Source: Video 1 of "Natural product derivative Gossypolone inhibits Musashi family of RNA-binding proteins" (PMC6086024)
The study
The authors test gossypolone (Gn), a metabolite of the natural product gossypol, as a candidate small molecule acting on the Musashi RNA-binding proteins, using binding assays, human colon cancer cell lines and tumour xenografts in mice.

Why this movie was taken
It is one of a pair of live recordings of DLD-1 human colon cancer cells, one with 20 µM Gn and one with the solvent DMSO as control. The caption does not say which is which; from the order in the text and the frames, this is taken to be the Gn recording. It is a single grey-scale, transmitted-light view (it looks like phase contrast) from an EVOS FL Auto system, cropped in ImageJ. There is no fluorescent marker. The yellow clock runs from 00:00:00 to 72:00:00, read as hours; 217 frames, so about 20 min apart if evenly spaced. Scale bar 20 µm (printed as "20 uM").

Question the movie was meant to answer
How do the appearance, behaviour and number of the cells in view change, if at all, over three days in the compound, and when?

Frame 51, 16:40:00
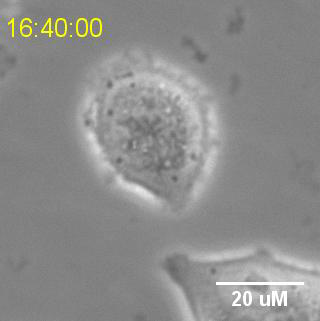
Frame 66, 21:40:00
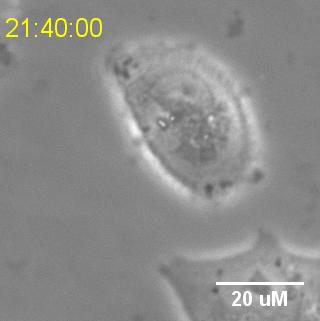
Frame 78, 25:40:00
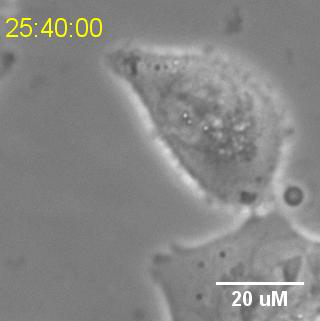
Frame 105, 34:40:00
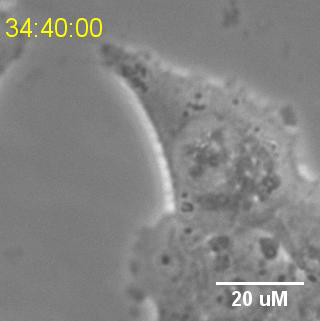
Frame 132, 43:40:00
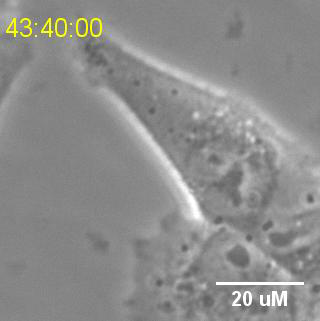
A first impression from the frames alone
The central cell may engulf one of the loose round bodies long before it dies. Seen: round bodies about 5 µm wide sit against the contact from about 24:40. At 26:40 one lies on the central cell's margin. By 28:40 a round, softer and darker body of about 4 µm lies several µm inside that margin, while a second body remains outside at the junction. A large dark vesicle is again visible inside the cell at 32:40, near the sheet-side edge, and a similar compartment lies beside the nucleus at 34:40. The second body fades to a faint circle as the two cells close over it between 30:40 and 32:40. The notes call these bodies drifting debris and do not follow them inward. Established: epithelial and carcinoma cells can engulf apoptotic bodies. Inference: the central cell may take up a fragment shed elsewhere, so some of its later dark vesicles could be phagosomes or phagolysosomes. A body lying on top of the cell would look similar, and the sampled frames do not prove it is the same body throughout.

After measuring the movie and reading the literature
The dark vesicle predates the supposed engulfment
Round debris touches this drug-treated colon cancer cell, but the dark vesicle seen inside was already there hours earlier and sits beside the debris in the same frames, so the cell was not caught swallowing it.

The first reader saw, in frames two hours apart, a round body on the margin of a gossypolone-treated DLD-1 cell at 26:40 and a dark vesicle inside it at 28:40, and asked whether the cell had engulfed it. This is one cell in one movie, without depth or markers, so neither engulfment nor the vesicle's nature can be tested directly. What can be tested is order and coexistence, and I followed every 20 min frame.

The ingredients are real. Loose bodies about 4-5 µm wide reach the flank from frame 73, and one lies against the margin in frames 79-82. A dark vesicle of similar size is inside at 28:40, 32:40 and 34:40.

The link between them fails. In registered crops the vesicle is visible from frames 69-71, before any body is seen at this contact. Vesicle and marginal body appear together in 4 of 4 frames, 79-82, about 9-10 µm apart. At the vesicle's fixed position a round feature is found in 10 of 10 frames 75-84, and none of 265 other interior positions matches its mean score; the position was, however, chosen after seeing it. When one of two outside bodies vanishes between 82 and 83, the vesicle moves about 4 px and no second vesicle persists. The vesicle shifts towards the margin from frame 86, which in sparse frames looks like arrival from outside.

Several measurements are less kind. Single-frame scores for the vesicle are no higher than texture hits; it is faint in 75-78; a forward random-start test did not separate it from chance; and a weak one-frame hit lies near the vanished body's place in 83. Backward chains nevertheless reach the same place in frame 72 at all five step limits.

The second body is unresolved. It remains visible in a narrowing crevice until frame 97, and faint rings lie further in afterwards, but a chain continued from there matches random starts. That tracker also lost the body while it was still visible, so this weighs little. It may have been trapped, overridden, lost or taken up.

The vesicle is probably lysosomal or autophagic, by inference. This fits the paper's report of autophagosomes after 14 h and its LC3/p62 blots, and autophagic vesicles under (-)-gossypol in bladder cancer cells. Uptake before frame 62 is not excluded.

The DMSO movie has too few loose bodies to be a control. The passages and Fig. 3 of the paper do not describe engulfment. Uptake of dead cells by carcinoma cells is known, so nothing new remains. The reader's own refuting condition, an internal vesicle arising independently, is met for the first body.

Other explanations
1. A becomes V (the reader's reading): against, 4 of 4 coexistence frames; about 2%. 2. A enters separately at 82-83: for, a weak hit at (271,168) in 83 only; against, no persistent second vesicle in the zone between V and margin in 83-85; about 4%. 3. B is taken up at 97-103: for, crevice position and faint rings further in; against, chain equals random starts; about 10%. 4. B lies on top or is trapped between cells and loses contrast: about 60%. 5. B drifts off and the later rings are texture: about 30%. Readings 3-5 compete only over B; phase contrast without z cannot settle them. 6. V is a phagosome from uptake before frame 62: none noticed in frames 52-68, earlier frames not followed; about 10-15%. 7. Splice, drift or display artefact: excluded for V and the bodies.

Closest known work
Nearest opened: PMC6086024, same movie, vesicles read as autophagosomes. PMC6695441 (opened in part): non-professional phagocytosis in 21 normal cell lines, citing cancer cells, rectal and anal carcinoma included; there uptake of whole cells is shown by staining, here none is shown. PMC4409725 (opened in part): (-)-gossypol raises autophagosomes and acidic vesicles in bladder cancer cells; compatible with V as an autolysosome. Not opened: PMC4609350, cell-in-cell events in anal and rectal cancer; PMC6796833, engulfment of necroptotic cells by non-professional phagocytes. Nothing is left as new.

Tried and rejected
Local-contrast filtering of frames 79-126 to follow B inward: rings not separable from granules. Forward random-start chains: V mean 0.65 equals the null 95th percentile of 0.65, so this did not support V's identity; starts can converge on V, so a fixed-position null excluding V was run instead. The forward B chain lost the visible body in 94-97, so its chance-level result after that is weak evidence against uptake. First debris-drift estimate hit its search limits and was replaced. Free-body counts are crude.

